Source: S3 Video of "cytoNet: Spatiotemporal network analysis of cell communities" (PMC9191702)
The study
The authors present cytoNet, a tool that turns microscope images into networks of neighbouring cells, and apply it to several systems. One is human neural progenitor cells (ReNCell VM) in culture, where they ask whether a cell's neighbours bear on its cell cycle.

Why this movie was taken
It is the denser of two plating densities filmed (caption "dense"; the text says "medium-density"; the file order points to this movie, though the field shown is not crowded). Cells on laminin were switched to medium without the growth factors bFGF and EGF, to induce differentiation. They stably carry FUCCI reporters: Cdt1-mCherry (magenta) marks nuclei in G1, Geminin-Venus (green) marks nuclei in S/G2/M; nuclei with neither are classed as quiescent. A third label, H2B-Cerulean (all nuclei), is not listed among the colours shown. Single panel, 20X objective, one frame every 10 min; printed clock top right, 0:10 to 57:50 hrs. No scale bar.

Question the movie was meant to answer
Which cell cycle phase are cells and their neighbours in, and does this change over time?

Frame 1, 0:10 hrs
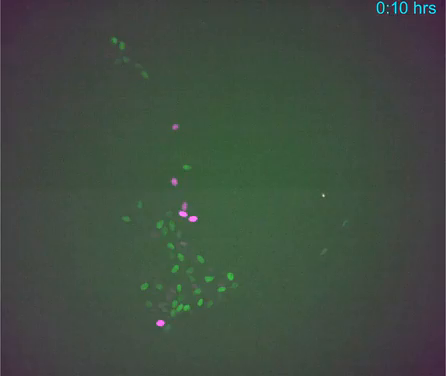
These human neural progenitors are a still-cycling population that has just lost bFGF and EGF, the signals that normally keep them dividing and hold back differentiation into neurons and glia. Their FUCCI reporters follow two opposing waves of protein destruction: Cdt1-mCherry builds up in G1 and is degraded as S phase starts, while Geminin-Venus builds up through S/G2/M and is destroyed by APC/C from late mitosis through G1. In other cycling cells, those past the G1 commitment point usually finish the round without mitogens, so withdrawal should act mainly on their daughters. The experiment asks whether those daughters re-enter the cycle or stop, and whether neighbours tend to share a phase, as contact or local signals might produce.

At this first time point most visible nuclei carry Geminin, so S/G2/M dominates the loose main colony and the small group beyond it. Only about six nuclei are clearly Cdt1-positive; three sit together at the colony's upper edge, and the two brightest may be recently divided sisters. Geminin levels vary widely, consistent with unsynchronised progress, dim nuclei perhaps being in early S. The faintest nuclei could be near the G1/S switch, newly divided or quiescent, and cells lacking both reporters may go unseen.

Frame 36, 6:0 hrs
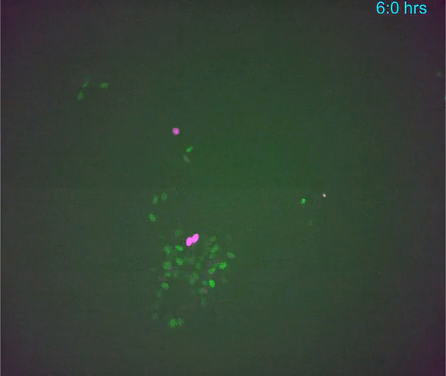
Progenitors are still moving through the cycle six hours after mitogen withdrawal, into mitosis as well as from G1 into S phase, probably because they had already committed. About four Geminin-bright nuclei, one in the small outlying group and the rest in the colony, become broader and dimmer and then lose most of their signal within ten minutes (near 1:40, 3:00, 5:00 and 5:50). That sequence fits nuclear envelope breakdown followed by APC/C destroying Geminin. At 6:00 a nucleus at the colony's lower edge has just broadened in the same way.

Of the six Cdt1-positive nuclei, three lose the reporter one after another: the one at the lower edge by about 3 h, fading over roughly 1.5 h, the lone one above the colony by 5 h, and the dimmer member of the trio last. This slow fading fits Cdt1 destruction at S-phase onset, although I cannot follow each nucleus into clear Geminin signal.

The bright pair and the outlying nucleus stay Cdt1-positive throughout, so the pair now looks less like new sisters than like cells in a longer G1. No new bright Cdt1 nucleus has appeared. The cells also migrate, drawing the main colony closer together.

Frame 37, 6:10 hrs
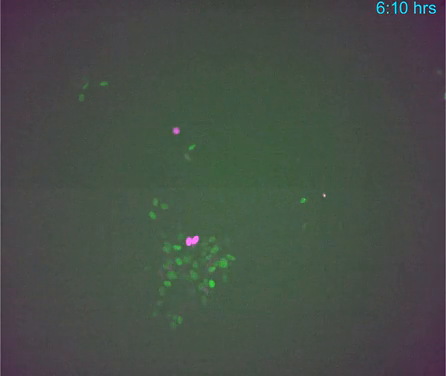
A progenitor at the colony's lower edge most likely divides in these ten minutes. Its Geminin nucleus, compact until 5:40, had broadened and dimmed by 5:50; at 6:10 it is replaced by two faint Geminin masses, while the neighbour beside it keeps its own signal. Spreading of the reporter, then splitting and dimming, fits nuclear envelope breakdown followed by chromosome separation as APC/C destroys Geminin. In phase contrast the cell is bright and rounded at this time, which cells sliding past one another would not explain. Cells already in G2 can therefore still complete mitosis without mitogens.

Elsewhere the cells move but keep their phase. In the trio of Geminin cells just above the main colony, one nucleus shifts by about its own length toward the colony, while the bright Cdt1 pair barely moves, so a cell's neighbours can change faster than its phase. The pair and the outlying nucleus keep their Cdt1.

A few nuclei inside the colony carry faint Cdt1 in both frames, possibly early G1 cells. Because background rises across the whole field, I would not read their changing visibility as Cdt1 accumulation.

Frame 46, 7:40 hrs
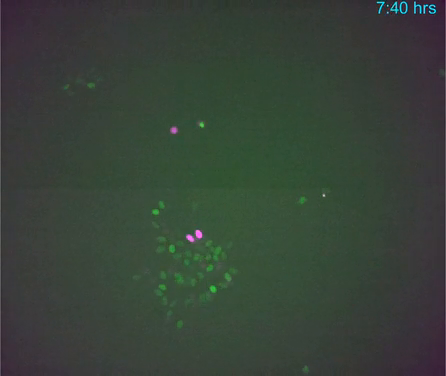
The progenitors mainly migrate and change neighbours over these 90 minutes, while most cycle states hold. The division at the lower edge runs to its end: by 6:20 the two faint Geminin masses have lost their signal and only the neighbour beside them keeps its reporter. Newborn daughters carry little of either marker, so they drop out of sight here.

The bright Cdt1 pair turns and pulls apart, from touching to a visible gap, yet both nuclei keep strong Cdt1. After more than seven hours this still fits a long G1 or arrest, and it shows that such cells remain motile and need no contact with each other to hold that state. The outlying Cdt1 nucleus also persists, and a Geminin cell crawls in over the lower border.

Near the outlying nucleus, a Geminin cell and its dim neighbour, faintly Cdt1-positive, draw together by 7:30. By 7:40 the Geminin nucleus is compact and bright, with a weak Cdt1 signal beside it. The compaction could be rounding for mitosis, but overlap or a dying nucleus would look similar.

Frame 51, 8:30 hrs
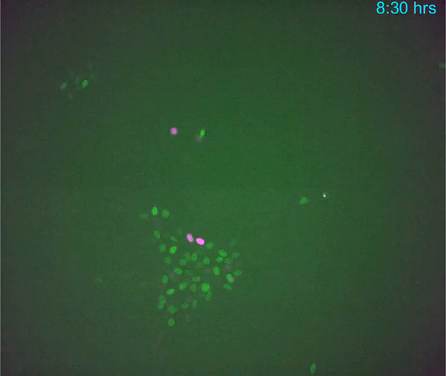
Another progenitor, at the colony's lower right, is probably in mitosis, so the division at the lower edge was not an isolated event. It was among the brightest Geminin nuclei, as expected late in the cycle. It stays compact until 8:00, then becomes a broader, dimmer patch at 8:10 and remains so to 8:30, the same change that preceded the split at 6:10. Nuclear envelope breakdown would let Geminin-Venus spread through the cell like this before APC/C destroys it. No daughters have appeared yet.

The Cdt1 pair swivels while staying close. One member dims modestly over the last 20 to 30 minutes, which could be the start of Cdt1 loss or a change in focus; its partner and the outlying nucleus hold steady.

Beside that outlying nucleus, the compact Geminin cell slides past its dim neighbour and keeps its reporter, so the mitotic rounding I suggested now looks less likely. A faint Geminin cell also leaves the colony's left side, travelling several nuclear lengths and losing its neighbours.

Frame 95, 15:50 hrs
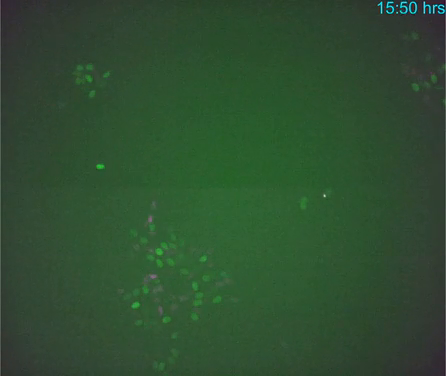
The colony now moves in both directions through the cycle: cells divide, long-standing G1 cells lose Cdt1, and a new set of weakly Cdt1-positive nuclei builds up. The rounded Geminin cell at the lower right loses its reporter at 8:40, and others broaden and then go dark within ten minutes, at the colony's tip at 10:40 and in the interior near 13:20. These are mitoses by their Geminin loss. Dim Cdt1 nuclei increase from about 11:00 along the left side and upper tip while bright Geminin nuclei become fewer, as expected if daughters are entering G1, though I cannot trace one.

In the bright pair, one member fades by 11:00; the other stays strong until about 13:50 and then loses its Cdt1 over roughly 1.5 h. That pace fits destruction at S-phase entry and argues against lasting arrest, though neither can be followed into Geminin. The outlying Cdt1 nucleus behaves differently: its reporter vanishes within 20 minutes after 8:30, while phase contrast still shows a rounded body in place, so death and leakage are likelier than S-phase entry.

The colony loosens and sends cells downward. One isolated Geminin cell migrates away yet stays bright, as expected of S/G2, and a mixed-phase group arrives at the upper right.

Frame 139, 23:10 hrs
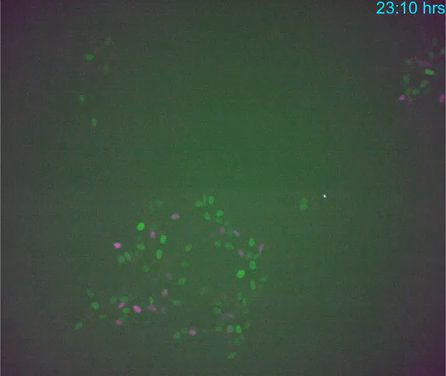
The progenitors are still dividing nearly a day after mitogen withdrawal, and a growing share sit in G1. The clearest case is the lone bright Geminin cell: its nucleus rounds and broadens at 16:20, splits into two faint Geminin masses at 16:50 and is dark by 17:00. This is mitosis with its daughters briefly visible, and it needs no neighbouring Geminin cells. The same compact, broad, then lost sequence recurs in the colony near 17:00, 19:30, 20:40 and 22:30, and near 21:30 in the small upper-left group, sometimes with a faint pair at the end.

Cdt1-positive nuclei were few and mostly faint at 15:50. From about 18:20 brighter ones appear, and by 23:10 a dozen or more stand out, too strongly for the rising background to explain. Cdt1 builds up with time in G1, so these are probably daughters aging in G1, though I cannot trace individuals. Division, and cells joining from below, explain why the colony holds more nuclei.

Geminin nuclei remain the majority, many of them dim, perhaps in early S. Migration opens the colony into a loose ring around a sparse centre. Cdt1 cells gather loosely at the lower left yet sit among Geminin cells, so neighbours do not uniformly share a phase.

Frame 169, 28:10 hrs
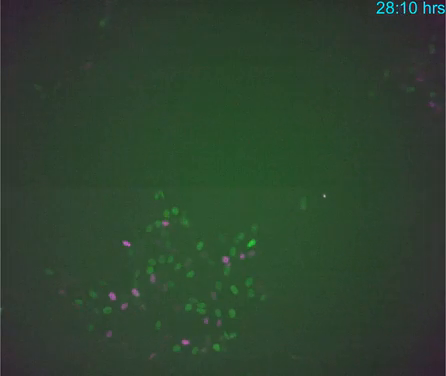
The progenitors in G1 are holding that state and adding to their Cdt1 rather than moving on together into S phase. The Cdt1-positive cell at the colony's upper left keeps its reporter for all five hours, as does one near the lower edge. Others brighten, including a cell on the right flank and several at the lower left, even as the overall background falls. This supports my reading that faint Cdt1 cells age in G1, but five hours cannot separate a long G1 from an arrest; the earlier pair held Cdt1 longer before losing it.

Other cells continue to divide. Of a bright Geminin pair in the interior, the upper nucleus broadens and rounds, is still bright at 27:20 and is almost dark at 27:30, which is how the earlier mitoses ended; its partner also dims but less tellingly. Another nucleus goes the same way near 24:40. Geminin cells still dominate, though fewer are bright.

Migration refills the colony's sparse centre, so the ring was transient. Cdt1 cells stay mixed among Geminin cells. A large, round Geminin-bright body crosses the field, probably a loose cell or clump drifting rather than crawling.

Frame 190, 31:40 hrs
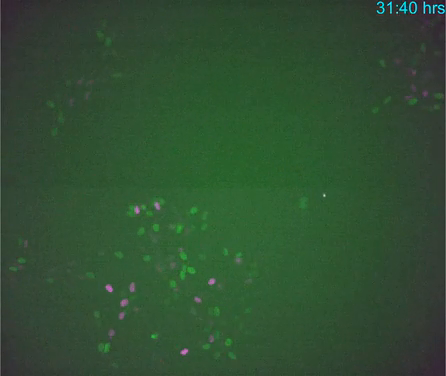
The colony's G1 cells remain parked in G1 while others divide around them. At least eight bright Cdt1 nuclei can be followed through all three and a half hours, including five at the lower left and one at the lower edge. This lengthens the evidence for a slow G1, though it still cannot show exit from the cycle. One weaker Cdt1 cell on the right flank fades gradually, perhaps entering S phase, but no clear Geminin follows.

The brightest Geminin cell, on the right flank, enlarges and rounds by 30:20, splits into two dimmer Geminin masses at 30:30 and is dark ten minutes later, a division seen through to its daughters. A cell near the lower edge does the same at 31:30, and one in the interior goes dark after rounding near 29:20. Mitosis therefore explains part of the loss of distinct Geminin nuclei; dispersal and rising background may add to it.

The Cdt1 cell at the colony's upper left climbs to join another near the tip, and a third moves into the lower-left string. Same-phase neighbours can thus be brought together by movement, without one cell switching another's phase. More mixed-phase cells also appear in the outlying groups, at least partly by migration.

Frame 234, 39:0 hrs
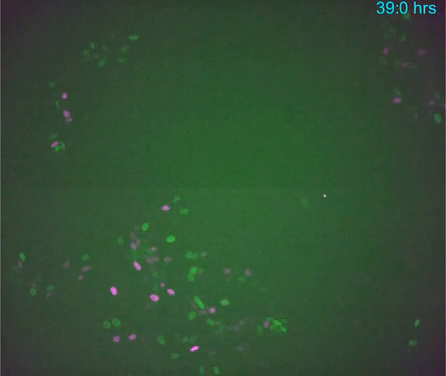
Many progenitors now sit in a long G1, possibly exit from the cycle, since all eight bright Cdt1 nuclei I was following keep their reporter for another seven hours. The lower-edge nucleus can be followed back to about 23 h, so it has held Cdt1 for about 16 hours, longer than the earlier pair was watched. A differentiation arrest becomes more plausible, though that pair's late loss urges caution.

The G1 state is not universal. One of the two Cdt1 nuclei at the colony's tip fades between 31:40 and 34:10, perhaps entering S phase, though Geminin neighbours hide its fate. Divisions also continue, though I find fewer than around 20 h: a Geminin nucleus at the lower right rounds and goes dark at 38:00, and one in the upper colony at 39:00. Faint Cdt1 nuclei gather in the colony's upper left while Geminin cells there thin out, probably new G1 daughters. In the upper-left outlying group, about four cells clearly raise their Cdt1, so G1 accumulation is not confined to the main colony.

The lower-left Cdt1 string disperses, each cell keeping its phase, while mostly Geminin cells bunch at the lower right. Migration thus builds and breaks same-phase neighbourhoods.

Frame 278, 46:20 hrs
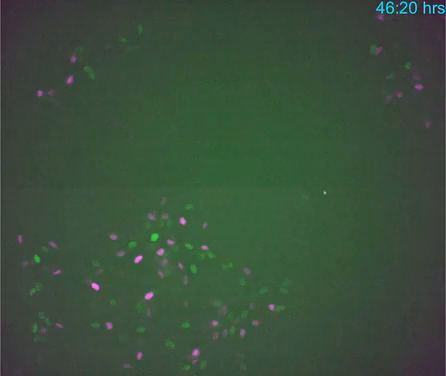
The colony is shifting further toward G1: Cdt1-positive nuclei now roughly match Geminin-positive ones, and the bright G1 cells are not moving on. The nine brightest Cdt1 nuclei I can follow in the main colony all keep the reporter for these seven hours, though two or three dim somewhat. The lower-edge nucleus has now held Cdt1 for about 23 hours, but since about 43 h it has been rounded and nearly still, so the crawling Cdt1 cells are better evidence for arrest. FUCCI alone cannot separate arrest from a slow G1.

Many divisions feed this shift. At least seven Geminin nuclei broaden or round and then go dark within ten minutes, near 40:20, 41:30 and 41:40 in the colony, around 44:30 in several places, at 45:40 on the right flank and at 46:10 in the upper-left outlying group. New Cdt1 cells become distinct along the upper right flank from about 42:40, and more at the lower right, where the Geminin cluster has thinned. Division followed by G1 entry probably explains this, with some migration.

Cycling has not stopped everywhere. One Geminin nucleus near the tip brightens, consistent with progress through S toward G2, while surrounded by Cdt1 cells. Its neighbours' G1 state therefore does not impose arrest on it.

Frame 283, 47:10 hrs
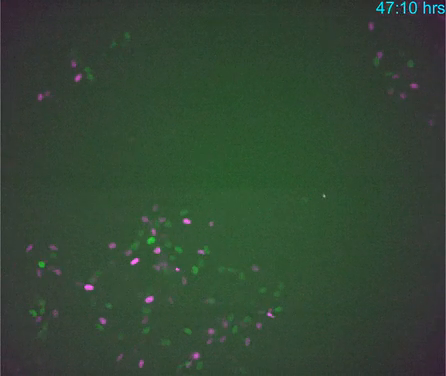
One G1 progenitor appears to be dying, so losing mitogens may cost some cells their survival as well as slow their cycling. In the colony interior, one weakly Cdt1-positive nucleus shrinks between 46:20 and 46:40, becomes a small, intense dot and stays that way for the remaining half hour. Concentrating the reporter in a collapsing nucleus fits apoptotic condensation. Mitotic condensation is less likely, because cells in mitosis should carry Geminin rather than Cdt1. In other neural progenitors bFGF and EGF also support survival, but a few deaths would occur in any culture.

A bright Cdt1 nucleus on the lower right flank changes differently: compact at 46:30, it is drawn out into an irregular, lobed sliver by 47:10 as it passes a Geminin neighbour. It keeps its reporter and its brightness, so a nucleus squeezed or bent in a moving cell is as good a reading as death.

The other bright Cdt1 cells hold their state. Near the tip, the bright Geminin cell keeps its reporter while a Cdt1 neighbour slides around it, again showing contacts changing faster than phase.

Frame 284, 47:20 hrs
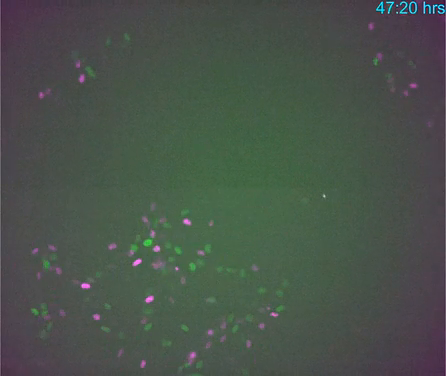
The progenitors mostly migrate over these ten minutes, but one in the left outlying group is probably entering mitosis. Its Geminin nucleus was compact and among the brightest, as expected near the end of G2, and is now a broader, dimmer, mottled patch. Its peak falls by about 40% while its total signal hardly changes, so Geminin has spread out rather than been destroyed, as nuclear envelope breakdown would do. Nuclear flattening could look the same, and no daughters are visible. The equally bright Geminin cell near the colony's tip is unchanged, so the dimming is local.

The interior Cdt1 dot stays condensed, which still fits a dying cell. The sliver on the lower right flank is now a smoother oval with a small, weak Cdt1 spot apart from it. The smoother outline favours a deformed nucleus in a migrating cell over death, and the spot may belong to a neighbouring cell.

At the lower left, a Cdt1 cell and its Geminin neighbour move apart, each keeping its phase. The Cdt1-channel background rises everywhere, so I infer no accumulation.

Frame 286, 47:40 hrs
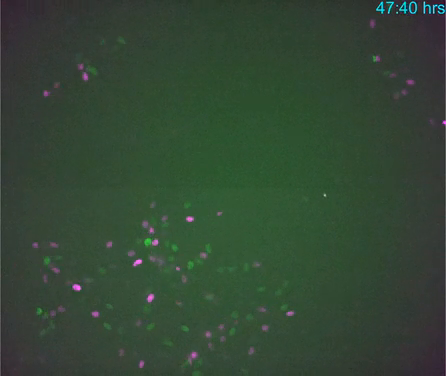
The Geminin cell in the left outlying group is probably passing through mitosis, while the rest of the population migrates without a clear phase change. Its reporter is bright again at 47:30 but still more spread out than before 47:20; by 47:40 the patch is elongated and its total signal has dropped by about 40%. The earlier dimming was therefore spreading without loss, as after envelope breakdown, and destruction by APC/C may only now be starting. A flattened nucleus would not explain the fall in total signal, although a focus shift could.

On the lower right flank, the Cdt1 nucleus that had looked like a sliver slides beneath its Geminin neighbour and beyond it as a smooth oval. It is a migrating G1 cell whose nucleus was deformed or seen edge-on, not a dying one.

The interior Cdt1 dot stays condensed and almost stationary while neighbours move, still favouring death there. Right of the tip, a weak Cdt1 nucleus shrinks while moving outward; early condensation or simple turning are both possible.

The bright Geminin cell near the tip and its Cdt1 neighbour now lie side by side, each holding its phase.

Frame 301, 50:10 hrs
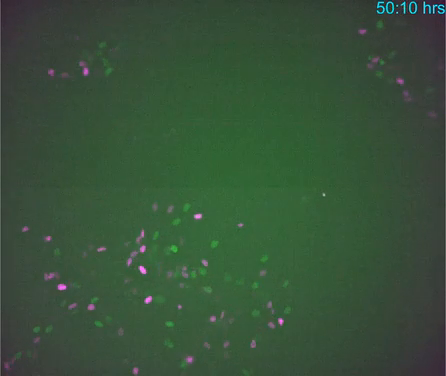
Two progenitors divide in this interval, so mitosis continues two days after mitogen withdrawal. In the left outlying group the nucleus suspected of mitosis loses its Geminin by 47:50, and two nuclei without either reporter are outlined in its place in the companion analysis of this field. Near the tip the bright Geminin cell, still bright and slightly enlarged to 48:20, is replaced at 48:30 by two faint Geminin patches that then vanish. Splitting and abrupt loss fit chromosome separation with APC/C destroying Geminin. A chain of about five Cdt1 nuclei then occupies the area; these are more likely neighbours moving in than its daughters, because newborn cells should carry little Cdt1.

A weakly Cdt1-positive cell in the lower interior probably dies: its nucleus collapses to a dot between 48:30 and 48:50 and stays there, almost motionless, to 50:10. The earlier interior dot pales and turns irregular beside a Geminin cell at about 48:30 to 48:50, after which it is hard to follow among neighbours. The small Cdt1 nucleus right of the tip keeps travelling outward, so turning or stretching in a migrating cell now seems likelier than death.

The brightest Cdt1 nuclei keep their reporter, extending their long G1 or arrest.

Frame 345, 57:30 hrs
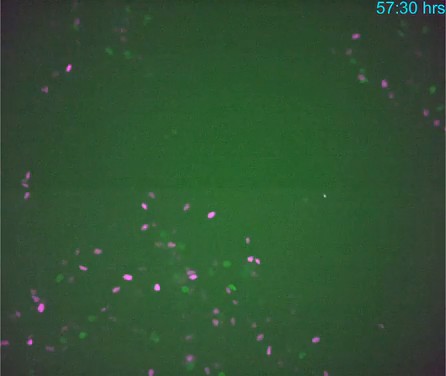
The labelled progenitors have moved further into G1 by nearly 58 hours without bFGF and EGF: Cdt1 nuclei now outnumber Geminin ones about three to one. Four of the brightest Cdt1 nuclei keep their reporter throughout, as does the lower-edge one, which has held Cdt1 for about 34 hours but is rounded and nearly still, so it may not be healthy. Together they make a differentiation arrest more likely, though not proven.

Geminin cells thin out but still divide. An isolated one in the lower colony stretches and then rounds by 53:20, and at 53:30 is a faint patch in which two separate nuclei are outlined in the companion analysis of this field; its Geminin is gone by 53:40. The bright, round one on the right flank keeps its reporter to 54:50 and is almost dark at 55:00, which fits the same event, though no daughters show.

The Cdt1 cells remain motile: one travels outward from the lower right flank, others climb at the left, and the upper-left group scatters. Cells thus keep G1 even as neighbours change. The lower-interior dot seems to become a fainter oval by 52:40, making the death I suggested less certain.

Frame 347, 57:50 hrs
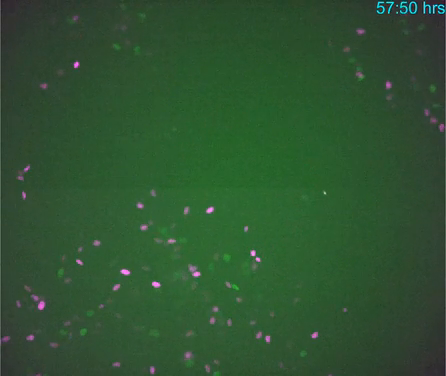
At the movie's end most labelled progenitors sit in G1 and keep migrating, but at least one may still be dividing nearly 58 hours after mitogen withdrawal. Just below the touching Cdt1 nuclei in the colony interior, a compact, round Geminin nucleus is distinct at 57:30, gone by 57:40 and does not return at 57:50. Abrupt loss fits APC/C destroying Geminin late in mitosis, as in the earlier divisions; newborn daughters would carry little of either reporter, so their invisibility is expected, though detachment or a focus change could look similar.

The brightest Cdt1 nuclei hold steady, and a Cdt1 cell stays beside its Geminin neighbour on the right as the latter's nucleus narrows, again opposite phases in contact. A small Cdt1 cell travels several nuclear lengths toward the colony, fast enough that it may be loosely attached.

Overall, the reporter-positive cells shift from mostly S/G2/M to mostly G1, fed by repeated divisions whose daughters probably then spend longer in G1, some perhaps leaving the cycle. Cells carrying neither reporter are not seen here and could change the balance. Whether neighbours influence the shift needs the network statistics.

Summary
FUCCI reporters follow cell cycle proteolysis: Cdt1 accumulates in G1 and is destroyed at S-phase onset, while Geminin accumulates through S/G2/M and is destroyed late in mitosis. At 0:10 most labelled progenitors carry Geminin, with about six clearly Cdt1-positive. Those six lose Cdt1 by about 15 h, five of them over an hour or more, most probably by entering S phase; the outlying one goes dark within 20 minutes and leaves a rounded body, so it probably died. Cells divide throughout the movie: in at least 25 cases a compact Geminin nucleus broadens or rounds and then goes dark within about ten minutes, sometimes as two daughters (6:10, 16:50, 30:30, 48:30, 53:30). From about 11 h faint Cdt1 nuclei accumulate, probably daughters, and brighter ones stand out by 23:10. Many then hold Cdt1 for hours while moving; one does so for about 35 h, though it is rounded and nearly still from about 43 h. Cdt1 and Geminin nuclei are roughly equal from about 42 to 46 h, and Cdt1 leads about three to one by 57:30. The simplest account is that cells finish their cycles after mitogen loss, then daughters stay in G1 longer or arrest. Meanwhile the colony first tightens, then spreads.

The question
The movie answers this partly. The labelled population shifts from mostly S/G2/M (0:10, 8:30) through a mixture (39:00, 47:20) to mostly G1 (57:50). Neighbours often differ in phase: a Cdt1 and a Geminin nucleus touch at 57:50, and the bright Geminin cell near the tip at 47:20 sits among Cdt1 cells. Same-phase groups such as the lower-left Cdt1 string at 31:40 are made and broken by migration. Comparing labelled neighbours in the main colony with shuffled labels at eleven times from 15:50 to 57:30 gave no excess of same-phase pairs, though this leaves out unlabelled cells and any time lag. The authors' companion overlay of this field outlines nuclei with neither reporter, about 40% of outlines at the start and over 60% at the end. That class need not be only quiescent: debris is outlined too, newborn daughters here enter it, and in other FUCCI cells double-negative nuclei are in late M or early G1 (PMC4178124). Without a growth-factor control the shift cannot be assigned to withdrawal alone.

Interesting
1. Early G1 cells leave G1, whereas many later ones stay. Cells may differ in whether they passed the commitment point before withdrawal. I am moderately sure of the contrast but not of its cause. In mouse immune cells high Cdt1 reporter marks G0 and low marks cycling G1 (PMC3774768), but here the brightest early cells lost Cdt1, so brightness alone is not proof. Tracking lineages with H2B and a CDK2 activity sensor, then re-adding bFGF/EGF at set times, would separate slow G1 from exit; p27, Ki-67 and βIII-tubulin staining would test arrest and differentiation.

2. The colony draws together by 8:30, then loosens and disperses by 57:50. Cell adhesion or motility may change as differentiation begins. I am confident of the dispersal but not of any link to G1. Comparing speeds by phase, imaging N-cadherin, and filming with growth factors retained would test it.

3. A weak Cdt1 nucleus condenses to a small dot at 46:20–46:40, then pales and turns irregular by about 48:50. This could be apoptosis after survival signals are lost. My confidence is low to moderate, since similar candidates proved doubtful. A live caspase-3/7 reporter, with and without growth factors, would decide.

